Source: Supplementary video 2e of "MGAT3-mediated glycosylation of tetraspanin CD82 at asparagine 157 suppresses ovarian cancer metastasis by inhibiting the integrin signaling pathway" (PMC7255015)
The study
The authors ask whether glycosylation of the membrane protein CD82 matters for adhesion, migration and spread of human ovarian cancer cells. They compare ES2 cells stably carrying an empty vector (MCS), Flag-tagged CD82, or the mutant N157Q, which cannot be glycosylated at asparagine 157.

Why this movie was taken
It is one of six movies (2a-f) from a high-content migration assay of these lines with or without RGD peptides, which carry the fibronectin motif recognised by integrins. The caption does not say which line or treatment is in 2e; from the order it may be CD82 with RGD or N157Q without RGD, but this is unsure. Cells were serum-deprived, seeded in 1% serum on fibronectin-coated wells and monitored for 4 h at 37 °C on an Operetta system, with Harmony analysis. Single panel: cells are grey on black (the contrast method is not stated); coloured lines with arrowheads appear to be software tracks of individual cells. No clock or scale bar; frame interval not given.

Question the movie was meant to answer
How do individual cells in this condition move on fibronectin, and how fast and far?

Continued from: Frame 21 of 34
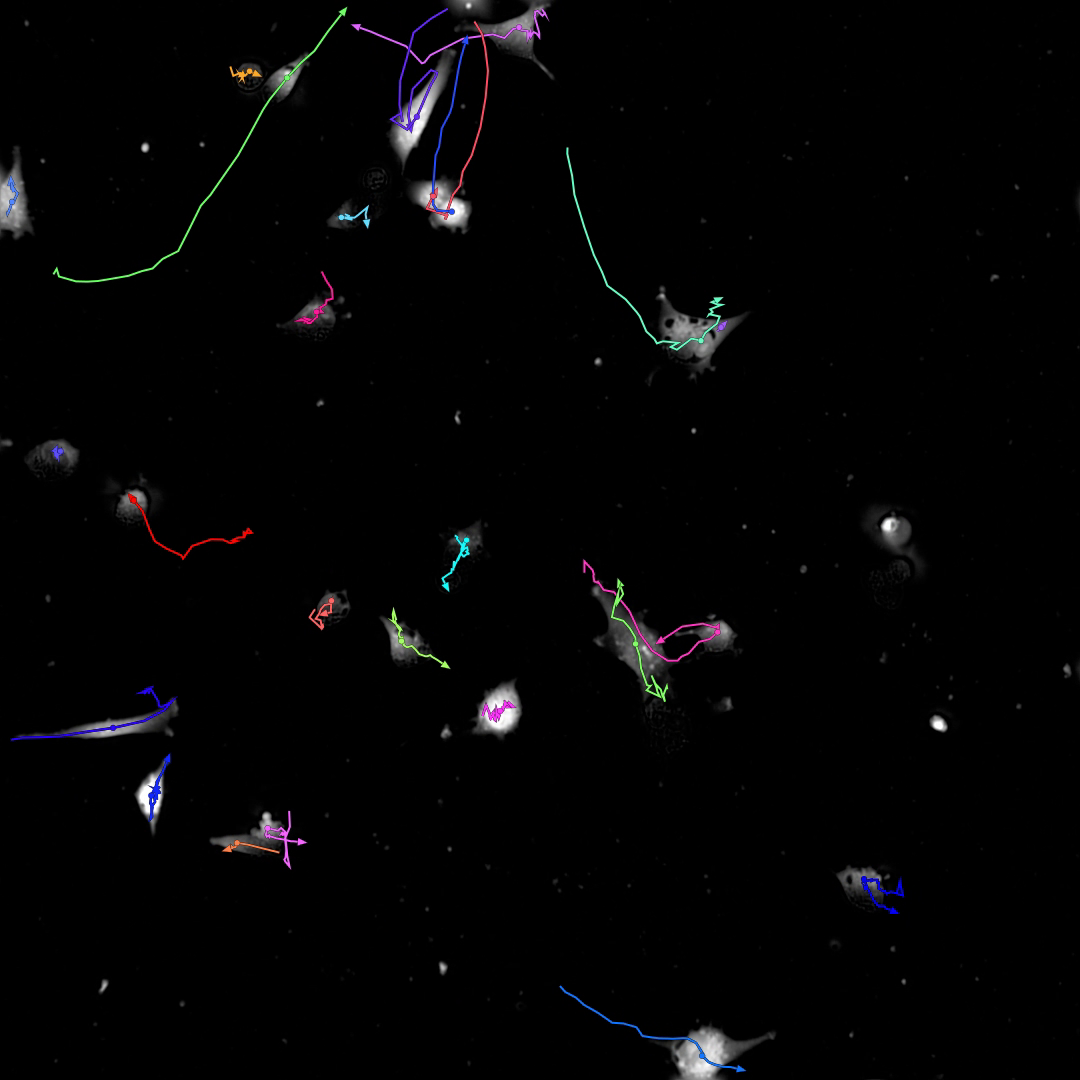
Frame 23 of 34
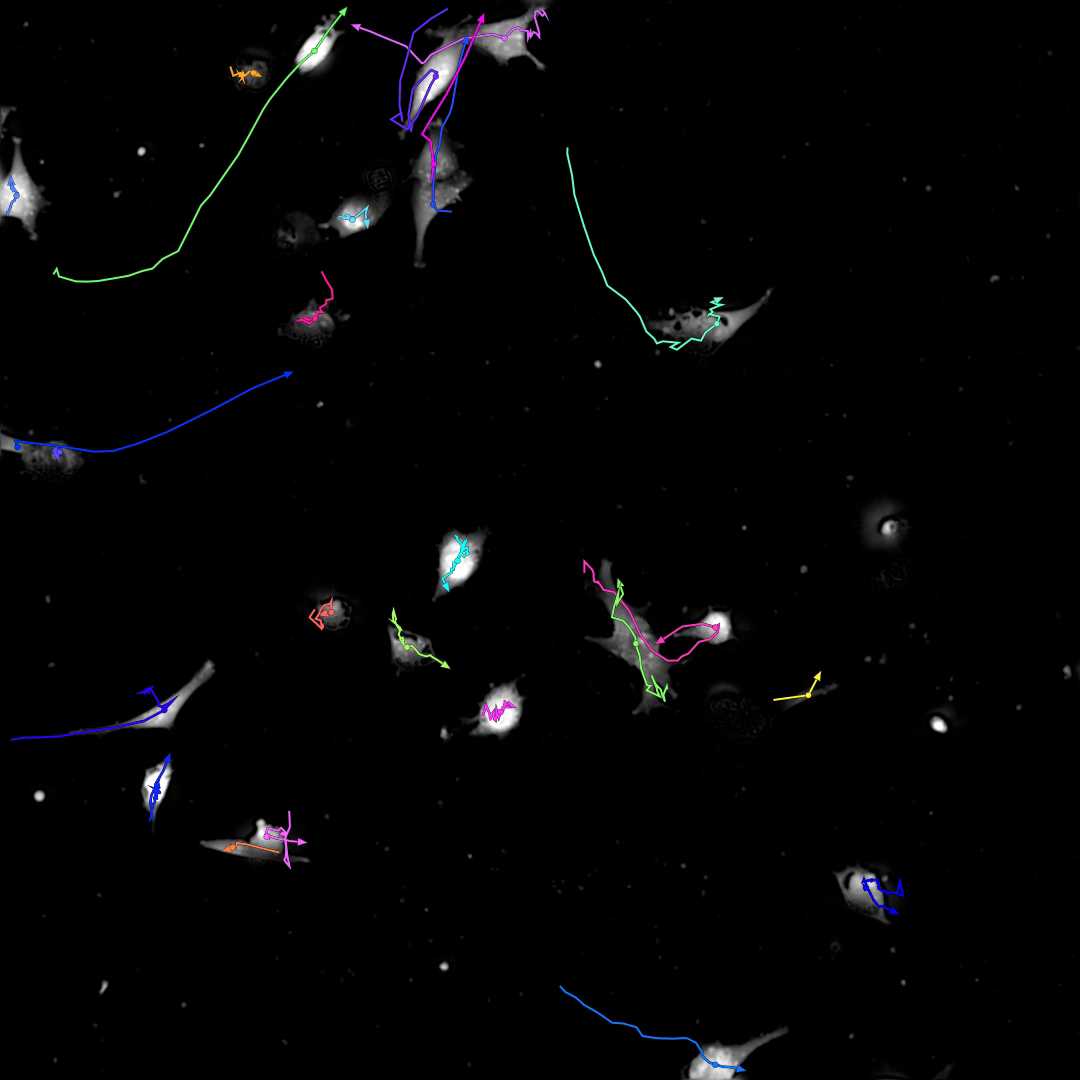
The cells keep reassigning front and rear, and those that settle on one axis move on. The cell stretched from the left has moved its body forward and drawn its rear into a thin tail, while its front turns and lengthens, so traction is beating the rear anchorage. The faint crawler pulls clear of the neighbouring pair behind a long bright front, which alone gains a track. The vacuolated cell finally resolves its competing arms into one long process; its dark spaces now lie mostly in the broad trailing half.

The touching round bodies flatten within one frame, then show two lobes with a cleft between them and a long lower process. Two cells are therefore likely, but their origin stays open.

Neighbouring cells reverse or pause. The upper spindle backs up its own path toward a neighbour, and the smaller cell of the neighbouring pair rounds up where its track turns back, probably losing polarity before choosing a new front.

The longest tracked traveller advances, shortening and brightening. A rounded left-hand cell vanishes without leaving a faint body, probably by detaching, while a newcomer enters from the left edge, overlapping a stationary cell.

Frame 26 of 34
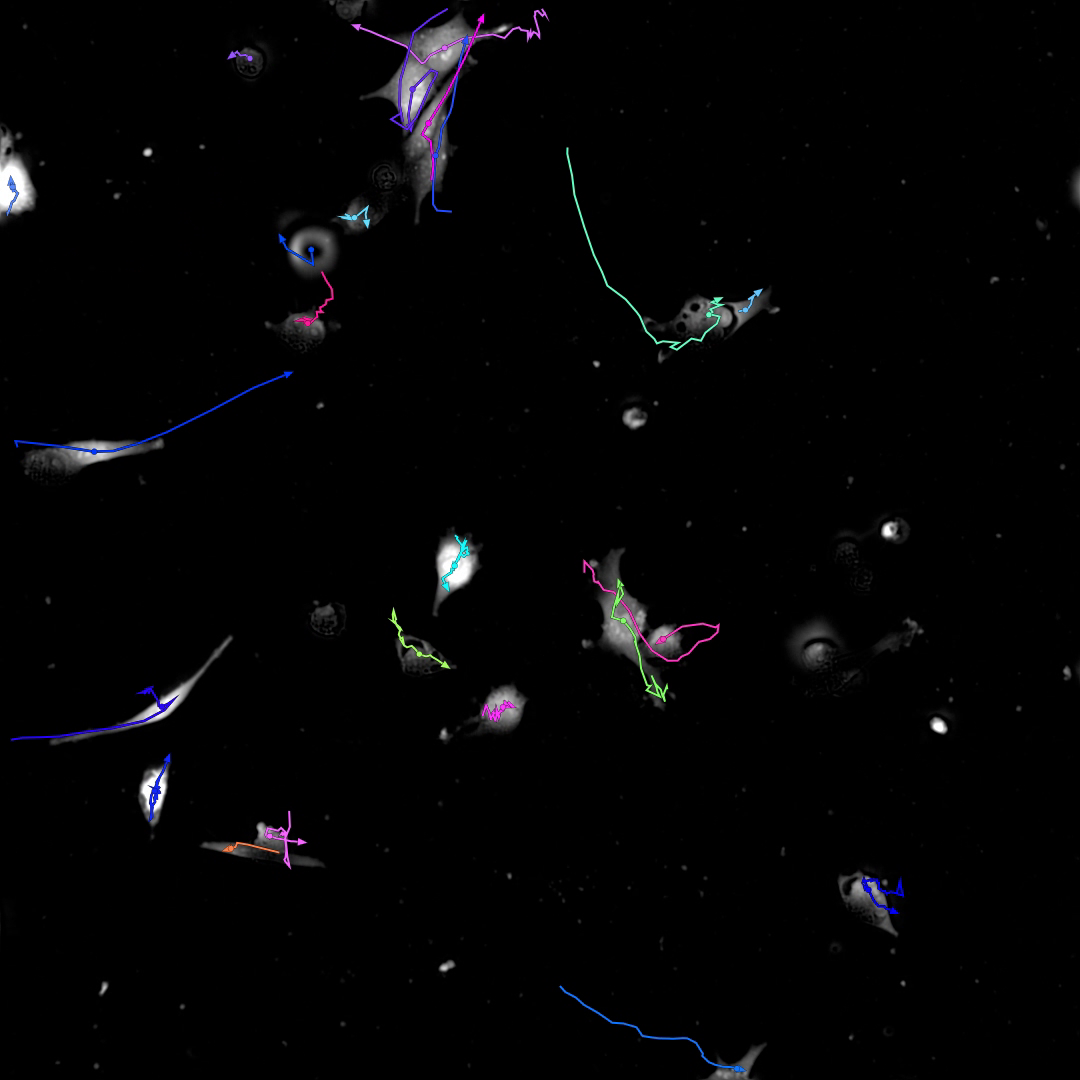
Cells now turn polarity into travel, by a fresh front or a reversal. The newcomer from the left edge slides past the stationary granular cell as a spindle, its front extending and rear following, while that cell does not move; the contact neither stops nor drags it. The faint crawler also keeps its long bright front and advances about three rounded-cell diameters, a haloed sphere riding against it. The smaller cell of the neighbouring pair has chosen its new front: it crawls back and re-spreads against the larger cell.

Near the top, the once-stalled right-hand cell advances on a thin tail. The two-track bodies move up together, now elongated side by side as two cells. All meet the upper spindle in a cluster.

The cell stretched from the left lengthens its front, but after one more short step its body stalls, so its rear anchorage again balances the pull.

Tracks need care: the longest tracked traveller reaches the field edge, the faint crawler's brief track ends while it still moves, and a ring-like body, probably a floating cell out of focus, gains a track without visible crawling. The vacuolated cell's second track probably reflects a dark vacuole splitting its outline.

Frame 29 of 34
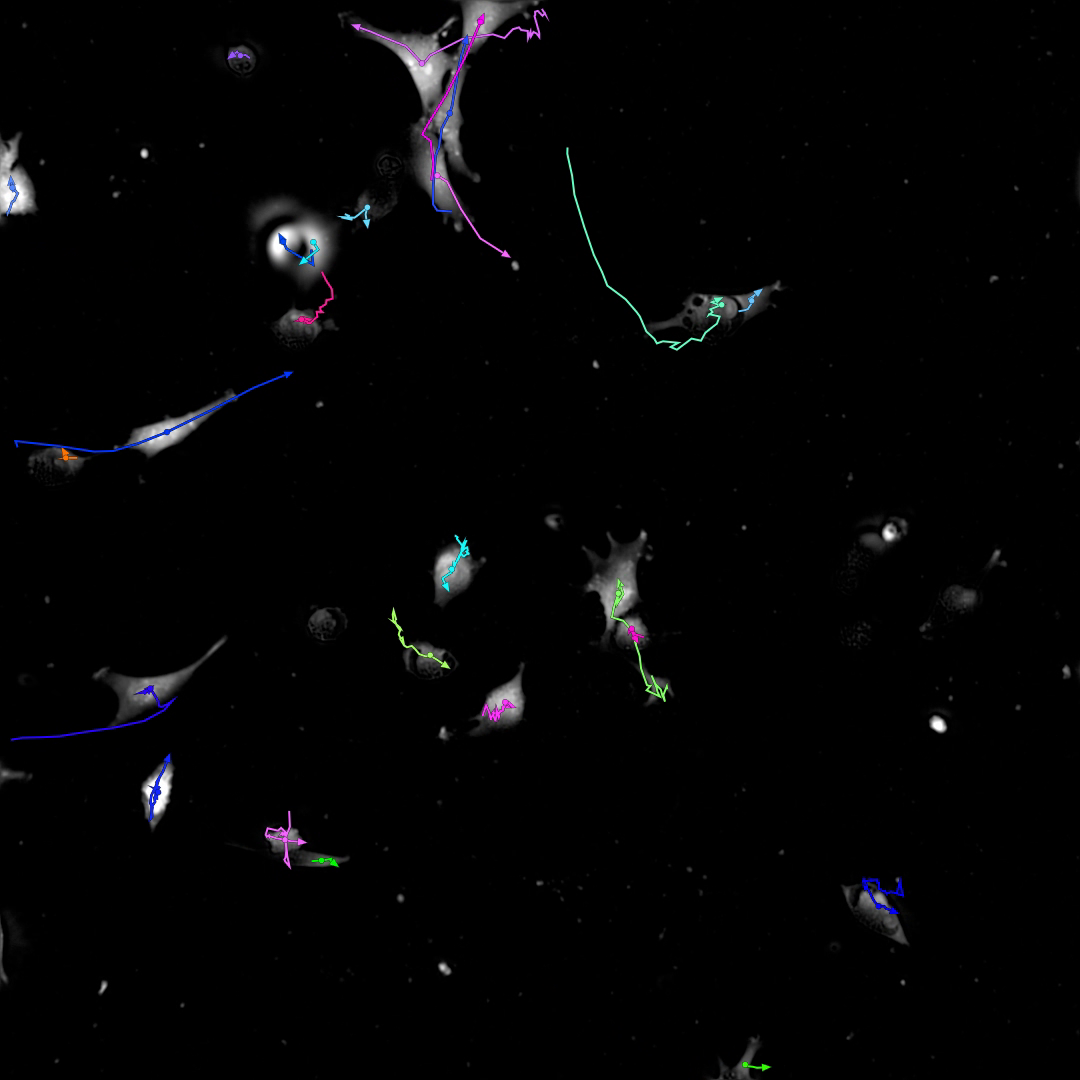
Rear release is now separating cells that travel from cells that merely change shape. The newcomer from the left edge crawls clear of the granular cell, advancing about its body length while a thin tail thins and shortens behind it. That neighbour stays put and now has its own track, confirming two cells. The faint crawler, untracked, moves about five rounded-cell diameters, its body brightening as it narrows to a spindle with a thin front and rear.

The long stretched cell shows that release need not produce advance. Its trailing process withdraws, yet the leading tip hardly moves and the body broadens backward with a new corner. Probably contraction freed the rear while the front lacked protrusive drive, and the long process may now become a tail.

At lower left, the slender cell reverses, drawing in one end and extending the other. The larger cell of the neighbouring pair shifts away from its lower end, leaving a small forked tip behind, and sprouts several spikes ahead, while its smaller neighbour stays in contact. The top cluster loosens as its members stretch in opposing directions, so contact has not locked them together.

The ring-like body brightens and gains a second track, probably as overlapping floating cells.

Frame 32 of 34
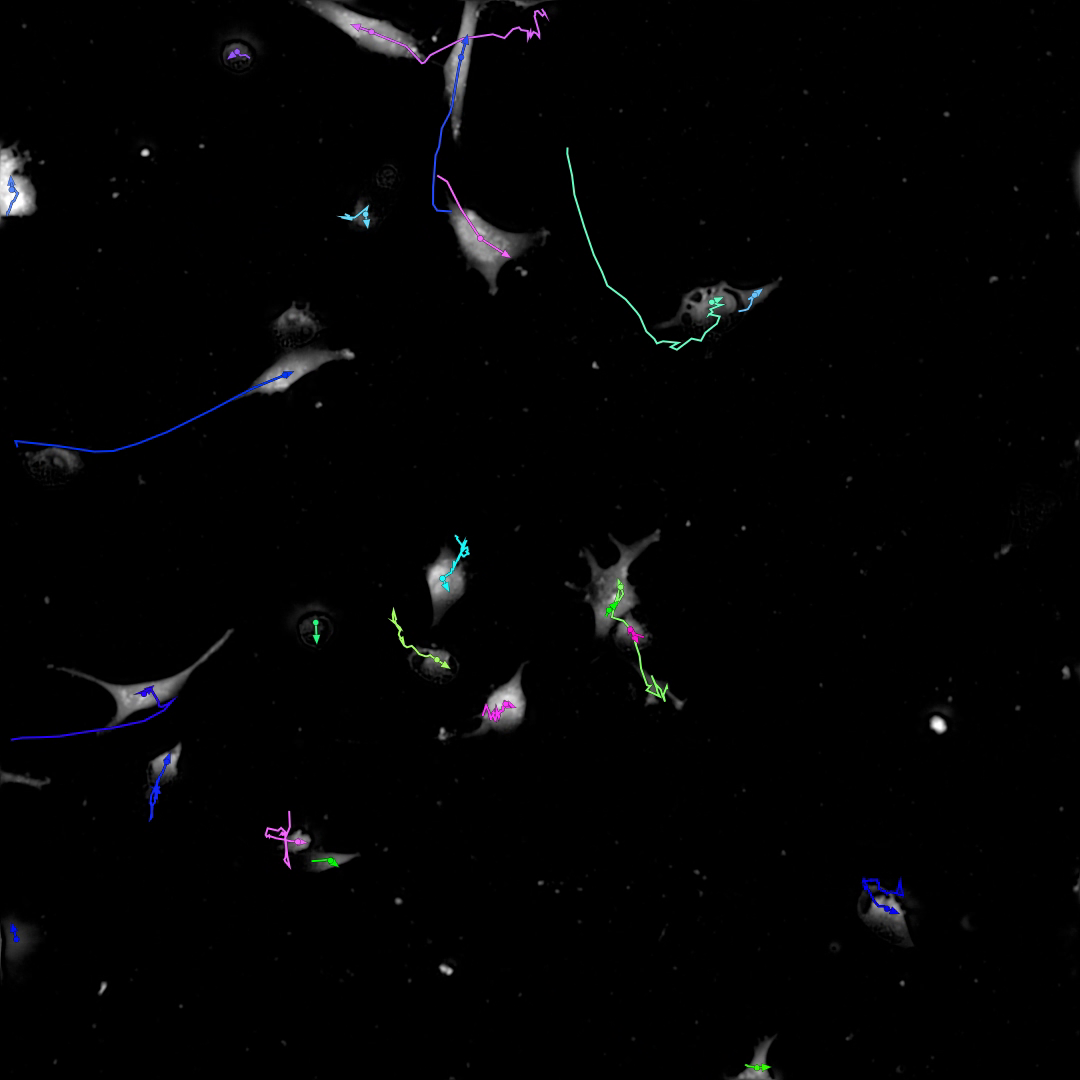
The top cluster now comes apart because its members crawl in opposing directions and their contacts give way. The lowest cell first shortens and brightens, probably contracting, while a thin strand still ties it to the cell above. The strand then parts and the cell advances behind a broad front with several corners. Another member moves away as a spindle toward the upper left, and a third stretches upward. This resembles contact inhibition of locomotion, though simple pulling apart could look similar.

The newcomer from the left edge travels well over a body length, its tail drawn in, and bends its front beside the granular upper cell it now passes, which stays put. The faint crawler reaches the right edge, having crossed nearly the whole field.

The lower-left spindle, stationary for most of the movie, frees its lower end and shifts about one rounded-cell diameter. The long stretched cell regrows a thin process opposite its first while its body stalls. My guess that the long process would become a tail is not borne out; opposing arms probably balance. The larger cell of the neighbouring pair lengthens a spike, also with little advance.

The ring-like body fluctuates, then vanishes, supporting a floating cell.

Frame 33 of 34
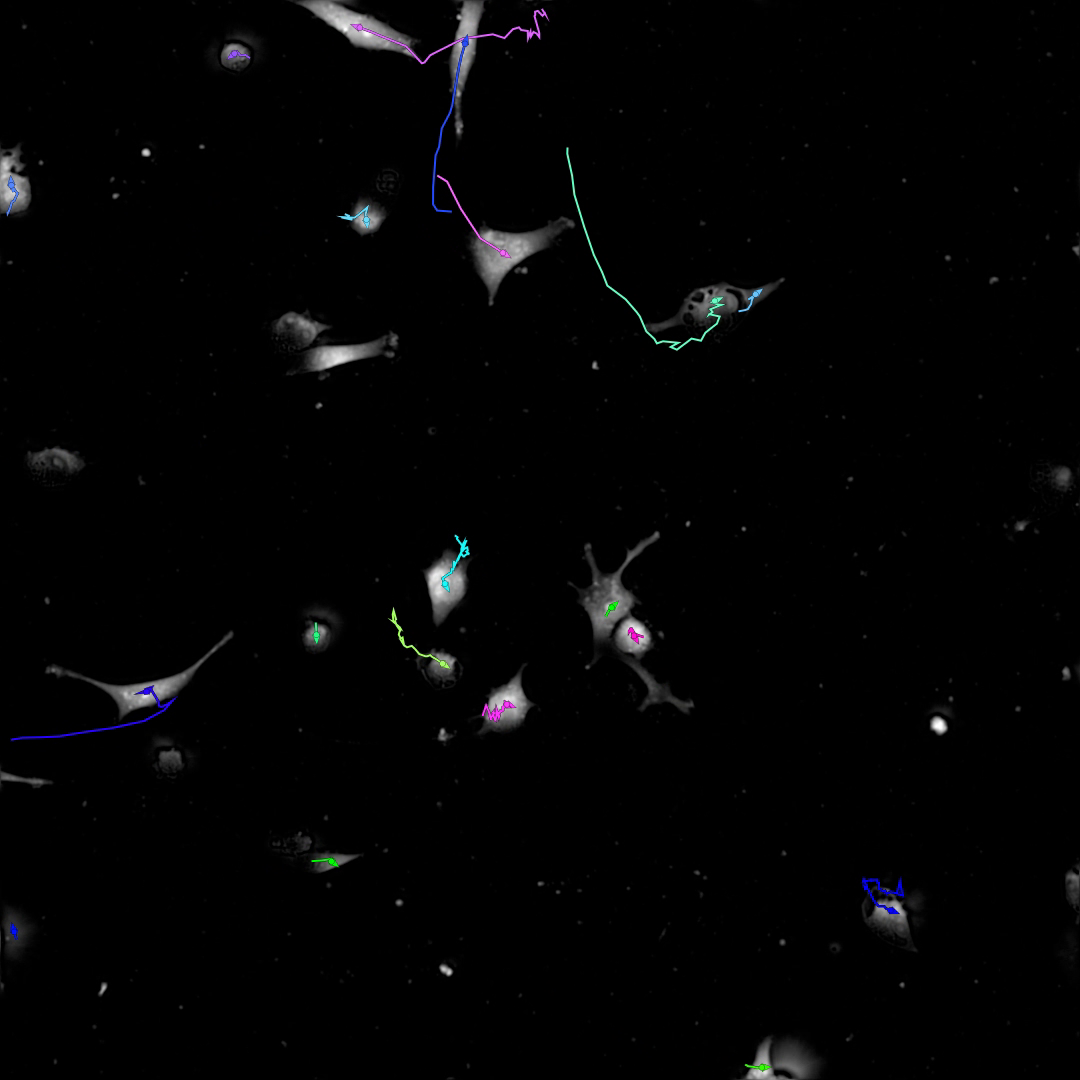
The smaller cell of the neighbouring pair probably loses its spread adhesions again: within one frame it brightens into a haloed sphere beside its larger neighbour. It rounded and re-spread earlier, so another adhesion cycle seems likelier than mitosis, though mitosis remains possible. The forked structure beyond it has stayed put since the larger cell shifted away and now joins a thin process leading back toward that cell, so it is probably the larger cell's still-anchored rear.

The lower-left spindle that had just begun to move collapses into a small, faint, haloed body and loses its track, probably through a similar loss of adhesion.

The newcomer from the left edge keeps crawling, its body sliding past the granular upper cell behind a knobbed, forked front while a tapered rear lags. The granular cell brightens and puts out a short point, so it is not inert. The newcomer's track has gone while it still moves, so the software may undercount its travel.

The lowest member of the former top cluster narrows its several corners into one dominant arm, probably choosing a front, with little advance yet. The long stretched cell still stalls between opposing arms. Some round bodies brighten while a small granular cell fades, so focus may contribute.

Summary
ES2 cells probably use integrins to grip fibronectin, while actin extends the front and myosin contraction pulls in the rear. No molecules are labelled, so this mechanism comes from other work. Times below assume the 33 distinct frames span 4 h (7.5 min each; the last frame repeats).

Many rounded cells spread by frame 4 (about 20 min), and some coupled frontal advance to rear release by frame 6 (about 40 min). Through frames 10-21 (1.1-2.5 h), behaviour diverged. One compact spindle kept its axis and travelled far, a barely visible cell went further still, another moved steadily toward the lower edge, and central cells stalled despite protruding. Spread and rounded states proved reversible. In frames 21-26, loosely rounded cells re-spread and gathered near the top; whether two were daughters stayed unresolved. By frames 32-33 (3.9-4 h) that cluster had separated, a newcomer was crawling fast, and a cell with opposing arms stayed stalled. Far travel went with one dominant front and timely rear release.

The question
The movie answers the question partly. Individual movement was very uneven: a few persistent travellers, many cells wandering within a cell width or two. The longest continuously tracked traveller covered about 12 rounded-cell diameters net by frame 25. The farthest was a low-contrast cell that entered at frames 5-6 and crossed nearly the whole field by frame 31, about 30 diameters net, mostly untracked. The newcomer, first seen around frames 22-23, moved about twice as fast per frame as the tracked leader over frames 26-32; its track also ended early. The large upper cell went far by frame 10, then slowed.

Absolute speeds cannot be given without a scale or confirmed interval. Lost, split and edge-limited tracks bias distances, here against a fast cell. Companion movie 2a shows many more long paths, but at higher density and with no condition stated, so nothing here shows an effect of CD82, its glycan or RGD.

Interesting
First, dark vacuole-like spaces appear in the large upper cell from frame 14, after it has slowed: its step fell from about 24 to 9 pixels per frame between frames 1-6 and 10-14. They grow to about 7% of its area by frame 24. They could be swollen macropinosomes or endosomes, but the order argues against them causing the first slowing. A few small central cells show some too. Fluorescent dextran, endolysosomal markers and macropinocytosis inhibitors would test this across many cells.

Second, several cells round and re-spread without dividing. The lower-left cell (frames 10-14) and the upper spindle (16-20) show this well. Bouts of contractility or integrin release could be responsible. I am fairly confident of the shape cycle, not the cause. DNA and paxillin reporters, with Rho-kinase inhibition, would separate it from mitosis and focus changes.

Third, contact outcomes differ: the newcomer slides past a stationary cell (24-29), whereas cluster members part (29-32). Front polarity or cadherin content might decide this. Confidence is low with so few encounters; many scored collisions with Rac and cadherin reporters would test it.

